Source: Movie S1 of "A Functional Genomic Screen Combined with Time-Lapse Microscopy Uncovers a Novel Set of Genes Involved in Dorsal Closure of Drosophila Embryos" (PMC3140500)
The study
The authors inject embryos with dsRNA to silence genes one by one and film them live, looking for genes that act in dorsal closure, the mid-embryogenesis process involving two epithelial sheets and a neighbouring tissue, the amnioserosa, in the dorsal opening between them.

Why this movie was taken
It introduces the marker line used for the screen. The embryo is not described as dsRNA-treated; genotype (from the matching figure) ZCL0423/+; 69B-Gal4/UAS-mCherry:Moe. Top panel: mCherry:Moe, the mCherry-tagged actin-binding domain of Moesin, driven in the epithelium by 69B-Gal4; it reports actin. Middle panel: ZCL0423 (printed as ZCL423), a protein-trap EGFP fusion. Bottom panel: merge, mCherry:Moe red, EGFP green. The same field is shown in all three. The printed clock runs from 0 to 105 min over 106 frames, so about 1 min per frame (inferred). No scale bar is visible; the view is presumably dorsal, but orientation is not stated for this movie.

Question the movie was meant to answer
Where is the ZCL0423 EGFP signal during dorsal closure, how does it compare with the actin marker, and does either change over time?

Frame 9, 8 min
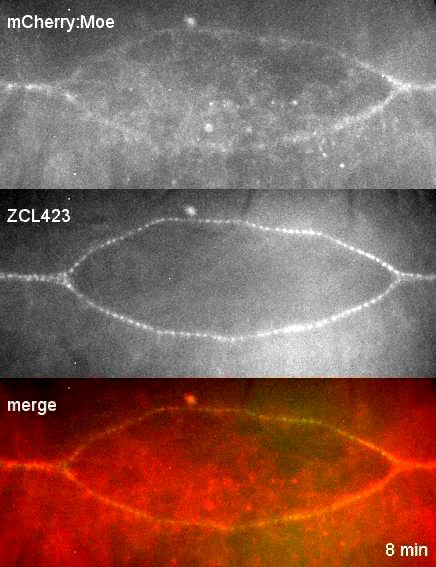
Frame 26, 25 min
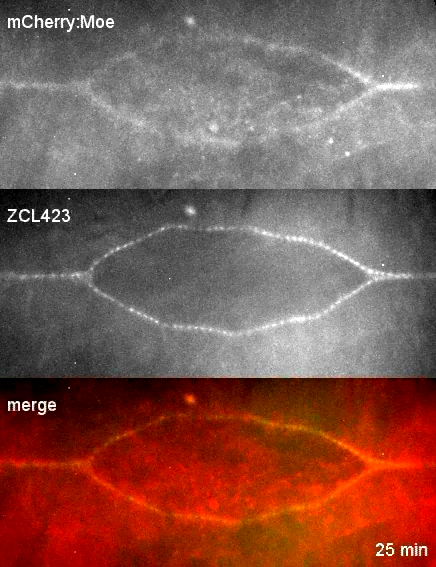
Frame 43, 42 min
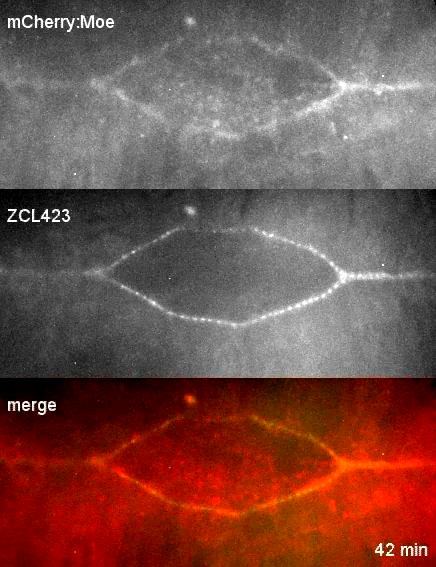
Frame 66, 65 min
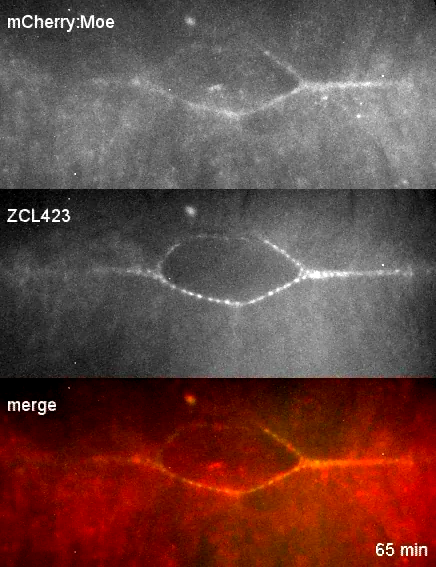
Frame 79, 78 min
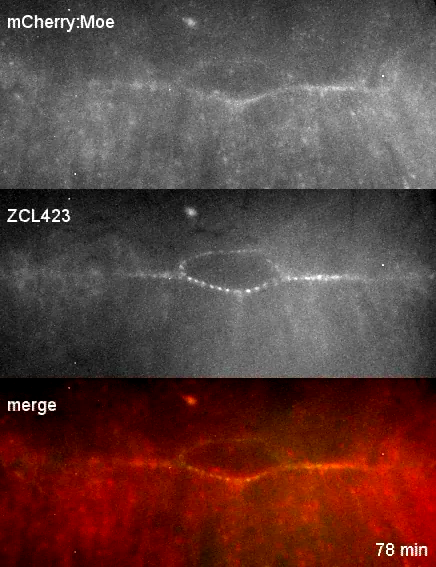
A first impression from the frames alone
Bends appear in facing pairs: the opening becomes a hexagon with corners at nearly fixed positions along the body axis. Seen in frames: the notes stress one midpoint corner, but from about frame 25 each edge has two bends joined by a flatter stretch. The bends on one edge lie roughly opposite those on the other, within a few dot spacings. The best-resolved pair (the known corner and the bend across from it) moves little along the axis for about 45 min while both canthi sweep past large distances. The flat stretch on the edge opposite the known corner keeps about the same length (roughly ten dot spacings) until late. Inference: this looks like a pattern written into both sheets, such as segment borders or other sites where the cable is anchored, rather than random pulls from amnioserosa cells. From established knowledge, segments repeat in both flanks and matched segments pair at closure. If so, the corners could be a label-free readout of segment register before contact.

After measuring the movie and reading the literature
Two closing skin edges bend at facing points
In one fly embryo filmed closing its back, the two advancing skin edges are gently scalloped, with bends that roughly face each other long before the edges meet; a link to body segments is plausible but was not tested.

The decisive test cannot be run: no movie here combines a whole opening with a segment marker. Two tests that could be run do not support a general segmental pattern. Regular spacing appeared in 0 of 2 other wild-type embryos, and facing survived RNAi against ptc, a segment-polarity gene.

During dorsal closure two epidermal sheets converge over the amnioserosa. The first reader saw the opening become a hexagon from about frame 25, with facing corners nearly fixed in position. In this one embryo the bends are real. Tracing gives 3-4 outward bends per edge against about one for a smooth lens with measured noise. They are present from frame 1, when 5 of 5 bends on each edge have a partner within 13 px; three interior pairs are secure. The hexagon is what remains once advancing canthi absorb the outer pairs.

With lens shape removed, the edges correlate at 0.68-0.88 in five of five windows up to frame 56, and each has a best period of 73-77 px early. This is nearly a single phase agreement. Several measurements qualify it. Early gaps vary from 57 to 104 px. The front-back reversed profile also correlates at 0.45 in frames 1-8. The central pair becomes offset by up to 16 px, and raw correlation falls to -0.17 in frames 61-72.

The bends behave roughly as material features: by eye, dots stay within one to two dots of the corner over about frames 10-60, and the flat upper stretch keeps 70-77 px of arc in frames 11-70, with 8 resolved dots in frames 9-44. They drift about 0.3 px/min while each canthus moves over 80 px.

Ordinary segmental scalloping is the best explanation, at about 55%. Published work places a groove at each segment border, about ten edge cells per segment, and a scalloped edge as a staging feature. One GFP streak meets the lower corner; other streaks do not align consistently. Segment identity, anchoring and cause are inferred.

The other wild types show facing bends in at least one window each, 2 of 2, but shallow or poorly traced and irregular. The source paper calls the wild-type hole an ellipsoidal teardrop, plots only width and height, and leaves the faint corners in Figure 1 unremarked. PMC6469929 is nearest, covering scalloping and flank matching. What remains is bend positions over time in one embryo.

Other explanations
1. Material bends set by something else, such as parasegment borders or compartment differences in cable tension: about 20%. For: the same period is expected, and no marker separates them. Against: grooves lie at segment borders; Zasp52-GFP was not detected in parasegment-boundary cables, so the streak is unlikely to be one.
2. Passive shape: lens taper, bilateral symmetry and amnioserosa pull: about 15%. For: mild, irregular bends in S3 wild type; reversed correlation 0.45 early. Against: smooth-lens null fails; bends persist tens of minutes. Amnioserosa pull itself was not measured.
3. Embryo-specific distortion by mounting or tilt: about 7%. For: strong regular pattern in 1 of 3 wild types; offset drifts to 16 px.
4. Tracing or display artefact: about 3%. Against: visible by eye; persistent; not tied to bead or label. Mistraced frame 35 was dropped from bend tracking.

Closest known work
Nearest: PMC6469929 (opened by keyword passages). Same: scalloped leading edge, segmentation grooves, flank arc lengths and segment widths becoming matched. Differs: no bend-position or curvature measure in passages read; its figures could not be viewed, so arrowheaded scallops in its Figure 3 may show the same thing. It also reports that flanks are less matched early, which cautions against exact early register.
PMC2882433 (opened by keyword): groove and mixer cell at each segment border; no curvature found.
PMC5344535 (opened by keyword): about 10 edge cells per segment.
PMC10112930 (opened by keyword): ZCL423 is a Zasp52-GFP trap; not detected in parasegment-boundary cables.
PMC9148979 (opened by keyword): title and abstract concern epidermal resistance to amnioserosa pull; no scallop or groove passage found.
Left as new: only the positions and facing of bends over time in one embryo.

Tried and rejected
Hexagon arising at frame 25: rejected. Exact fixation: rejected, slow drift. Even spacing: narrowed, early gaps 57-104 px. Streaks as segment marker: a check gave 157, 236, 313 matching bends but included seam pixels outside the canthi, plus off-phase peaks at 288 and 368; stricter strips leave only the lower-corner streak. ptc RNAi as negative control: did not come out negative. Raw curvature correlation: inflated by lens shape and falls to -0.17 late; replaced by residuals, which stop at frame 56. Bend tracks U1, U4, U5, L1, L4, L5 jumped after canthi arrived and are not used late. Not run: Engrailed or Patched stripes with whole-edge curvature; no such movie in this paper.

